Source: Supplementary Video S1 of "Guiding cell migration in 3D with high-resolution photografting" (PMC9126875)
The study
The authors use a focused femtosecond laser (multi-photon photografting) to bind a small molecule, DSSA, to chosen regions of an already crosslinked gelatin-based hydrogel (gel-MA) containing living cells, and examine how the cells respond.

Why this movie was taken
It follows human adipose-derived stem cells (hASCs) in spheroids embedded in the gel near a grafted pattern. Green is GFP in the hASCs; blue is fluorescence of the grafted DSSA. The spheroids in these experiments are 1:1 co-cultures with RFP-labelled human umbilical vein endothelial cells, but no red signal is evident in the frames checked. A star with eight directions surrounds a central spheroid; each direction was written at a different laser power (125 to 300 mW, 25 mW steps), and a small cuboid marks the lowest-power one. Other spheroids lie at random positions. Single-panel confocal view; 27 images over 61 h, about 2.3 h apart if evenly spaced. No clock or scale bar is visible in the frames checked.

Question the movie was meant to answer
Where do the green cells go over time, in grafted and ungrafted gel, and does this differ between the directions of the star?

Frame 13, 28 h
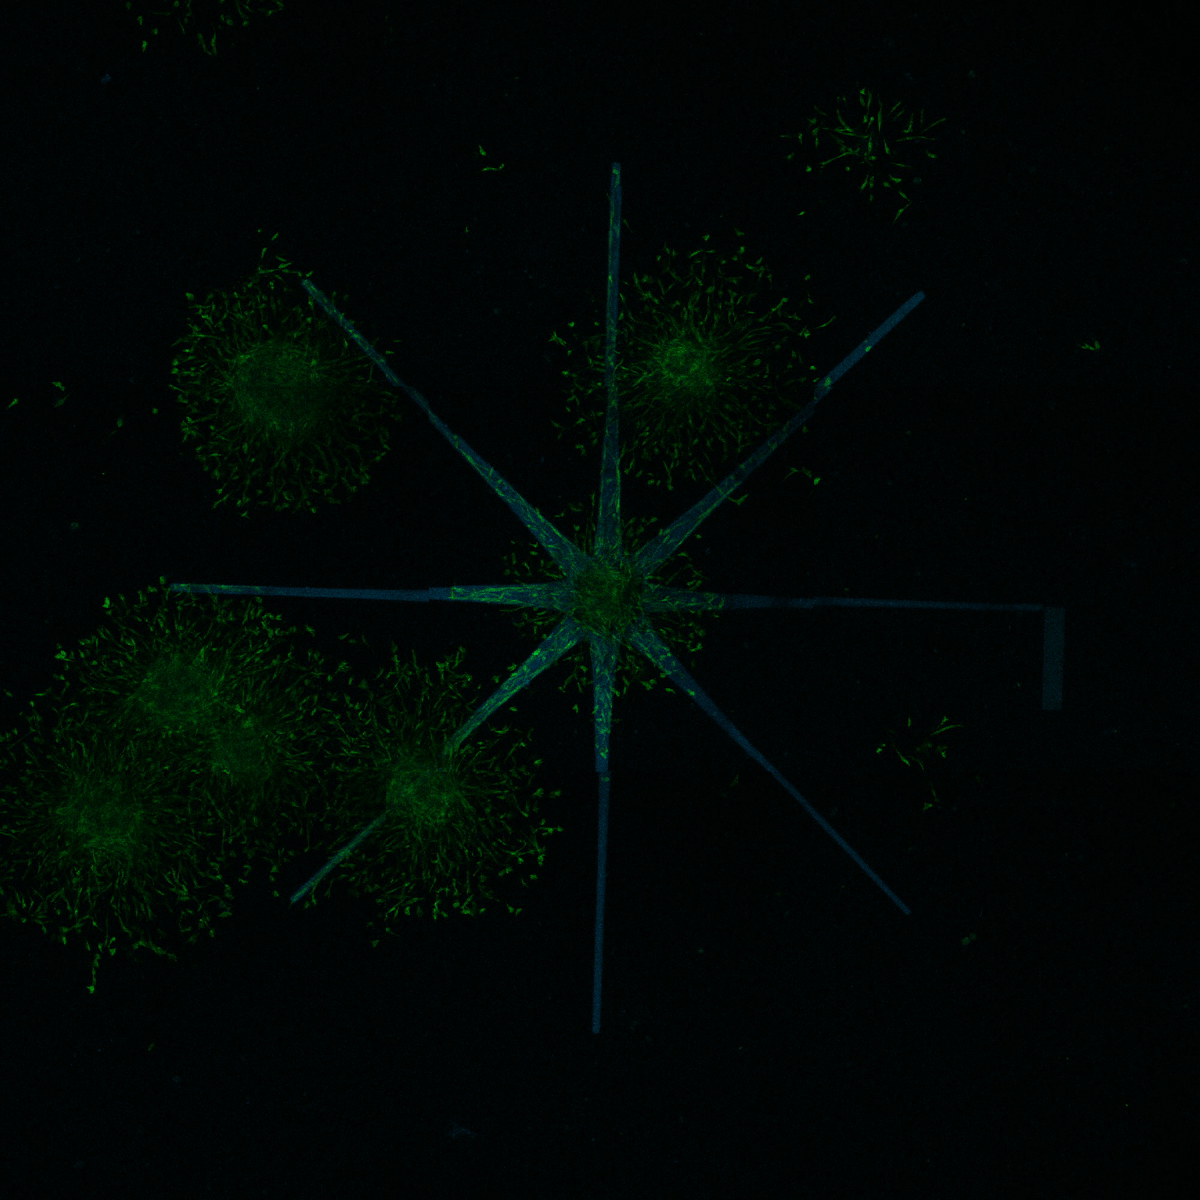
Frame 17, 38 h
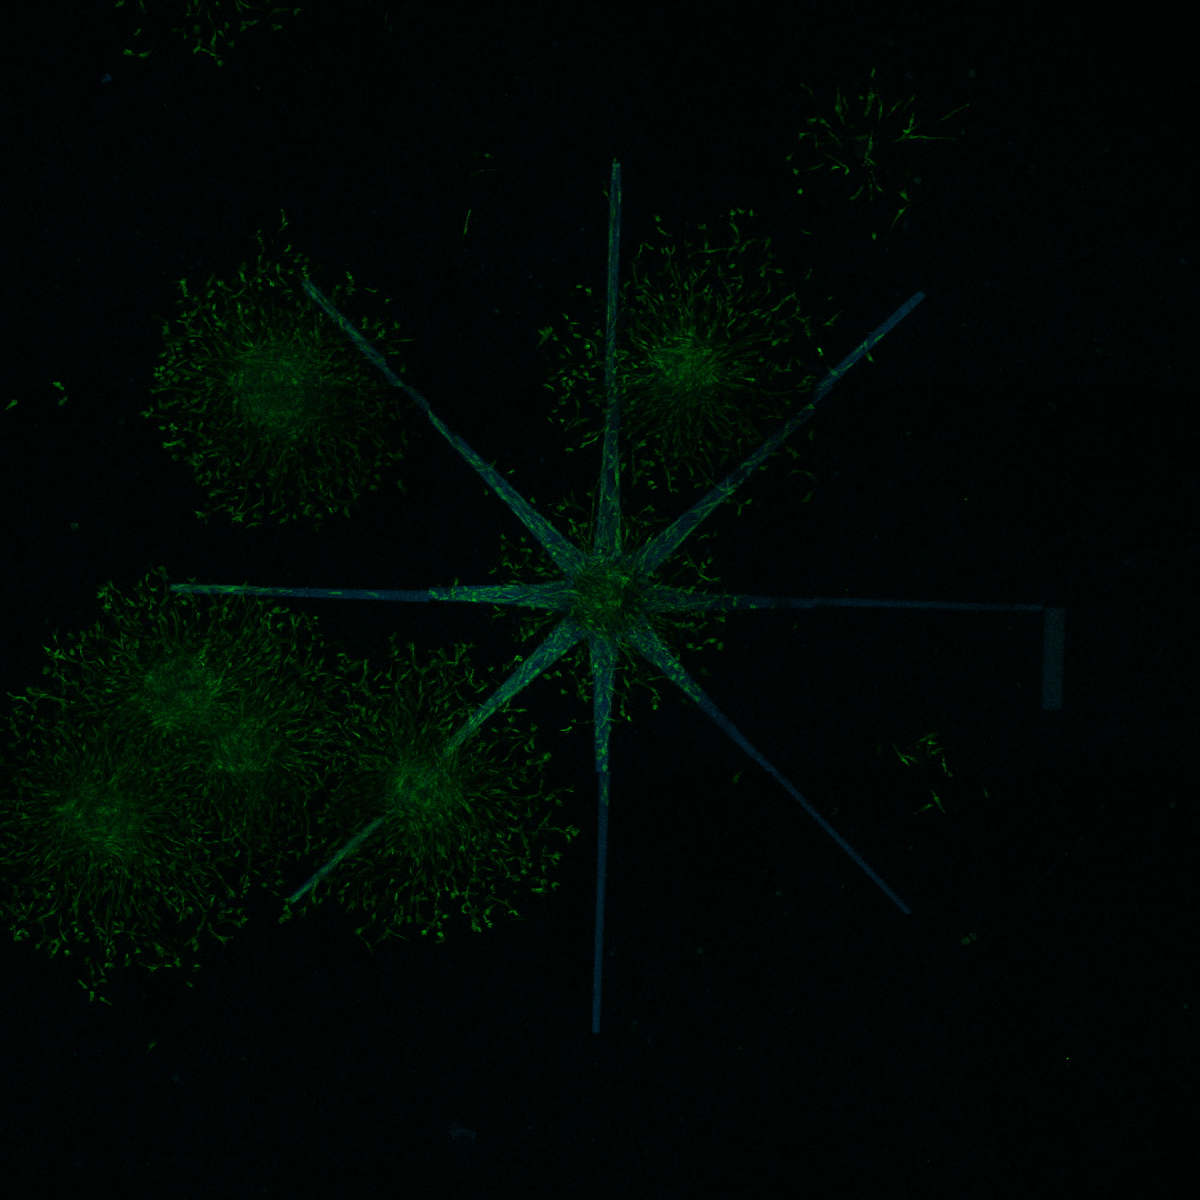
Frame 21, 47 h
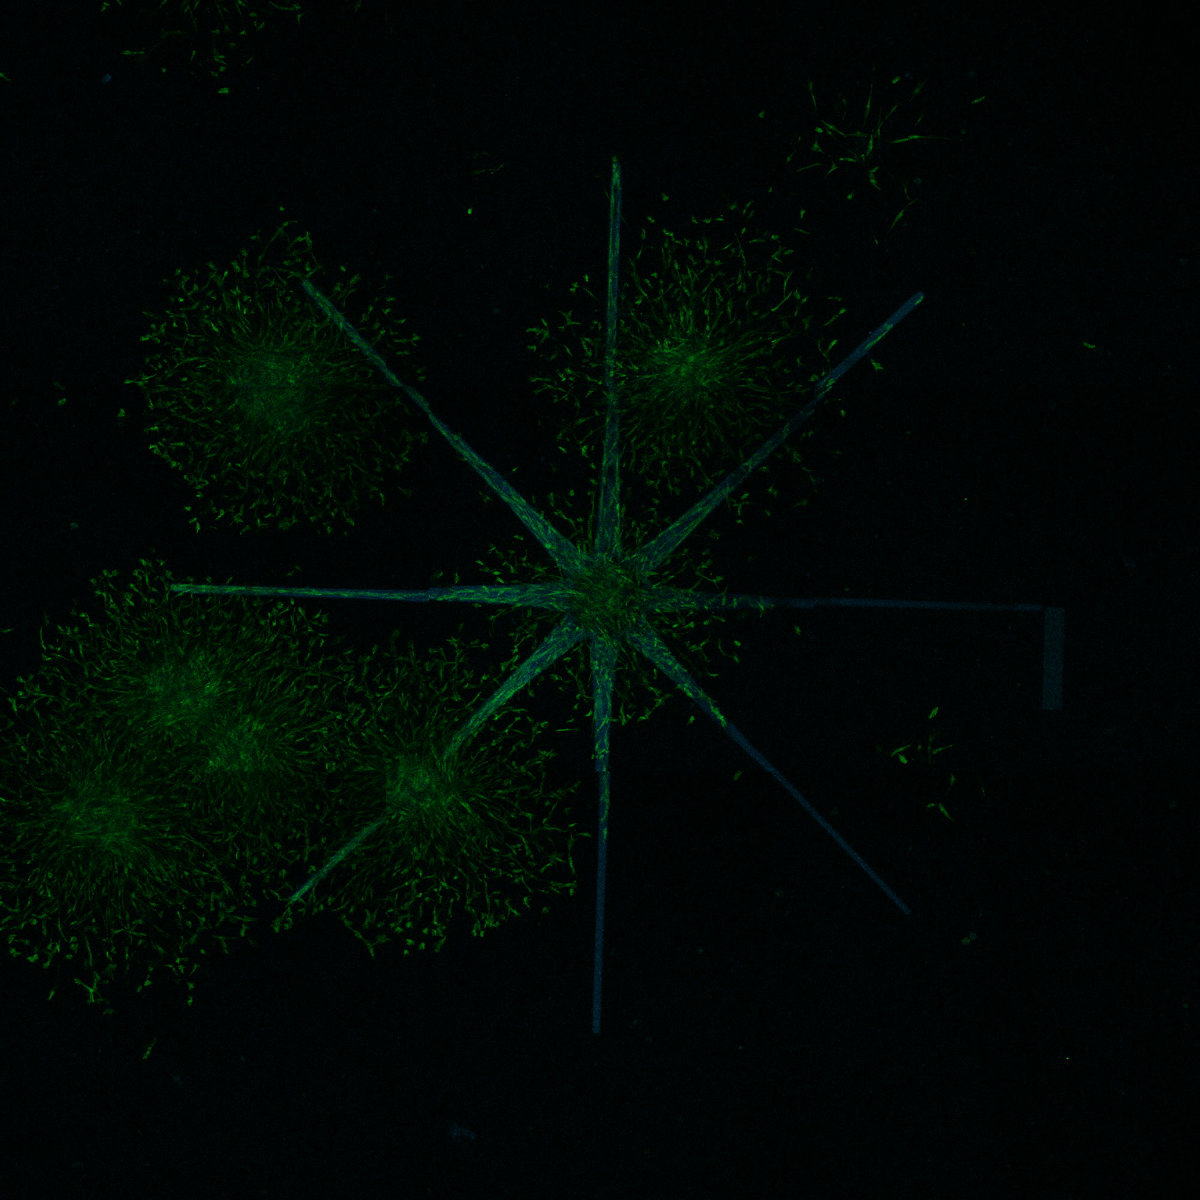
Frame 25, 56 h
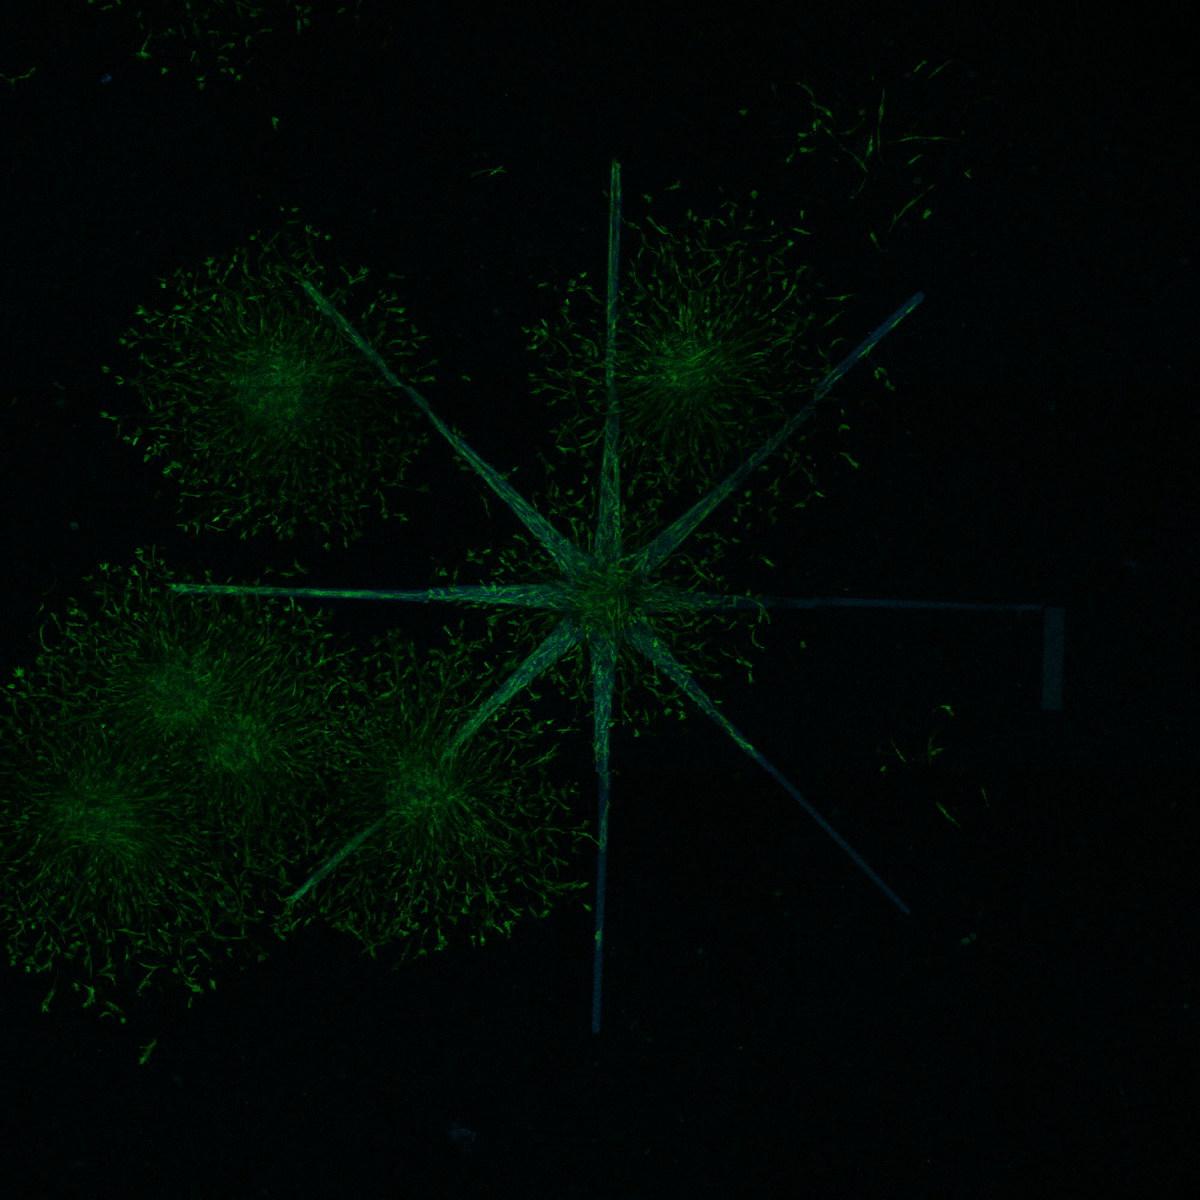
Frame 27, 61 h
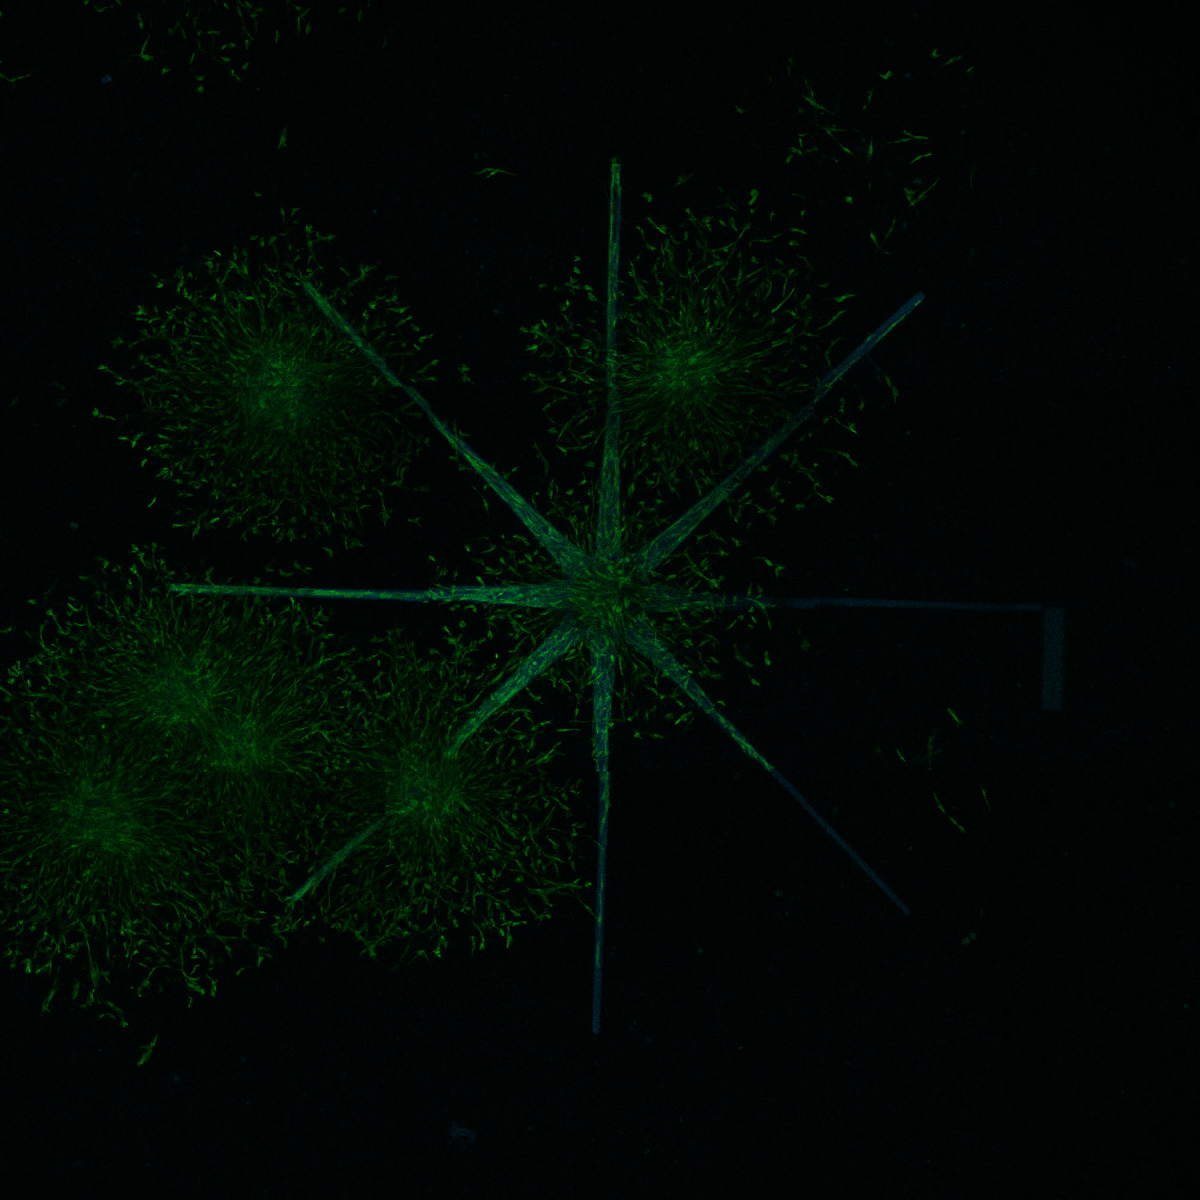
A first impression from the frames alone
Colonisation may not rise steadily with dose: a weak-dose limit and less filling on the probable highest-power arms. Seen: the lowest-power arm stays empty beyond about its inner third, its clockwise neighbour fills to a little over half, and the middle arms fill most densely. The upper-right arm, beside the lowest-power one on the other side, keeps a sparsely occupied, DSSA-dominated outer part to 61 h. Inference: if power rises clockwise around the star, as the increasing arm width suggests, the response has a threshold and then a plateau or decline. Very high dose could damage or over-modify the gel, or make it too soft for traction. Powers are not labelled on the arms, and neighbouring spheroids feed some of them.

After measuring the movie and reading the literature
Weak laser tracks guide stem cells only weakly
In this one star, the tracks written at the two lowest laser powers drew stem cells only weakly, and the nearly empty far end of the highest-power track is more likely due to fewer cells arriving from neighbouring spheroids than to too strong a dose.

Two results went against the reading and come first. The lowest-power arm is not inert: against ungrafted strips of the same shape, its front is ahead of all six at 6 of 10 times, tied at 3 and not ahead at 1, and it is more densely covered. A wider-sector comparison had misled me. And a weak 300 mW arm appears in 0 of the 2 other stars where powers can be read (Figs S4 and 5a).

The pattern described is nevertheless present in this star, the only one filmed. The paper's layout confirms that power rises clockwise from 125 mW on the right to 300 mW at the upper right. At 61 h the 125 mW arm is empty beyond about a third of its length, the 150 mW arm is filled to just over half, the 200-275 mW arms are filled to the tip, and the outer 300 mW arm has two cell-like peaks against eight to twelve on the filled arms.

At the weak end, guidance is present but small, and the 125 mW front stalls from about frame 19. Near the centre, cell numbers are 5-6 per arm at 125-150 mW and 8-11 at every higher power. That suggests an early plateau in this star, though crowding limits the counts and Fig. S4 places the step later. What saturates is untested.

At the strong end, the comparison is mostly one of supply. In all four arms filled to the tip, the outer half was colonised by streams from a neighbouring spheroid. The 300 mW arm's nearest neighbour is farther away, and its adjacent zone is 30% occupied only at frame 14, against frames 1 to 10. The poorly fed 175 mW arm has an equally thin end. At frame 7 the central front on the 300 mW arm was as far out as on any uncontaminated arm. Some shortfall remains: after seeding it filled less than the 275 mW arm, and its on-arm enrichment is lower. Cells appear beyond it rather than along it, perhaps passing above or below, which one projected view cannot show. Overdose is thus not excluded but unlikely.

The paper reports a weak positive effect of power, plots three powers and describes neighbour feeding. The opened collagen study shows that matrix dose responses can be non-monotonic, in a different system. What is left as new is small: a measured weak response at 125 mW and a warning that outer-arm filling in this movie is not a dose response. Isolated spheroids with rotated power order would settle it.

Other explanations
A. True decline at very high dose (damage, over-modification, excess softness): about 8%. For: NE inner count 7.8 against 9.8-11.0 at 175-250 mW and 8.8 at 275 mW; on-arm to flank ratio about 2-3 on NE but about 4-5 on W and NW; filling after seeding slower than N. Against: frame 7 front 126 px, as far as any uncontaminated arm; 0 of 2 other stars show it; the 275 mW arm fills to the tip; single cells reach the NE tip.
B. Depth mismatch, with the neighbour's cells crossing above or below NE in projection: about 35% as a contributor. Cells appear beyond NE without turning along it. Untestable in a single projected view; arms are stacked in depth (Fig. S3).
C. Shading alone: under 10% for the outer part, which is in a well-lit tile (DSSA 44 vs N 50) and where peak counts agree (2 vs 12). It does bias inner N and NE brightness.
D. Wider arm thinning the same cells: rejected as main cause; width differs less than 2-fold, signal about 10-fold.
E. Steady rise with dose, as the paper models it: about 40%. For: early fronts, rho 0.93 without SW at frame 7; Fig. S4 by eye, rho 0.88. Against: inner counts (rho 0.24), and early-front rho falls to 0.21 at other thresholds.
F. Strict threshold, with no guidance at 125 mW: under 10% after a check.

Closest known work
PMC9126875 (source, opened) is the nearest: same star, cells and power series; it already reports weaker migration at low power and neighbour feeding. What is left: the 125 mW arm measured against ungrafted gel, the flat inner counts above 175 mW, and the 300 mW shortfall, which I attribute to supply. PMC4589685 (opened): 3D motility of HT-1080 and MDA-MB-231 cells is biphasic with collagen density, falling then rising, explained by fibre alignment; similar in being a non-monotonic matrix dose response, different in cells, gel, no grafting, and opposite shape. PMC9205987 (correction, opened): no relevant data. PMC12998415 (not opened, opening seen): multiphoton-ablated tracks for invasion in collagen. Seven searches found no other DSSA grafting dose series.

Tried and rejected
My first claim, that the 125 mW arm guides no better than plain gel: it came from the third-farthest cell in wide gel sectors (E 104, 135, 152 px vs gel 101, 134, 170 at frames 13, 21, 27), which favours the gel because a wider area holds more cells. Equal-area strips reversed it. The six strips come from two gaps, so they are not six independent controls. Front position after neighbours merge: not used. SW left out of some early rankings because a spheroid lies on it. Green brightness as density on inner N and NE: biased by tile shading, so peak counts and scaled thresholds were used. Early-front rankings: rho 0.14-0.69 with all arms, 0.21-0.93 without SW, by threshold and frame; no single value is trusted. NE-E gap not used as free-gel reference, since upper-spheroid cells enter it. Peak counts under-count crowded areas, so equal late counts may be a counting limit. Fig. S4 fronts read by eye (about 92, 111, 108, 102, 124, 172, 141, 183 px for 125 to 300 mW), one arm neighbour-fed.

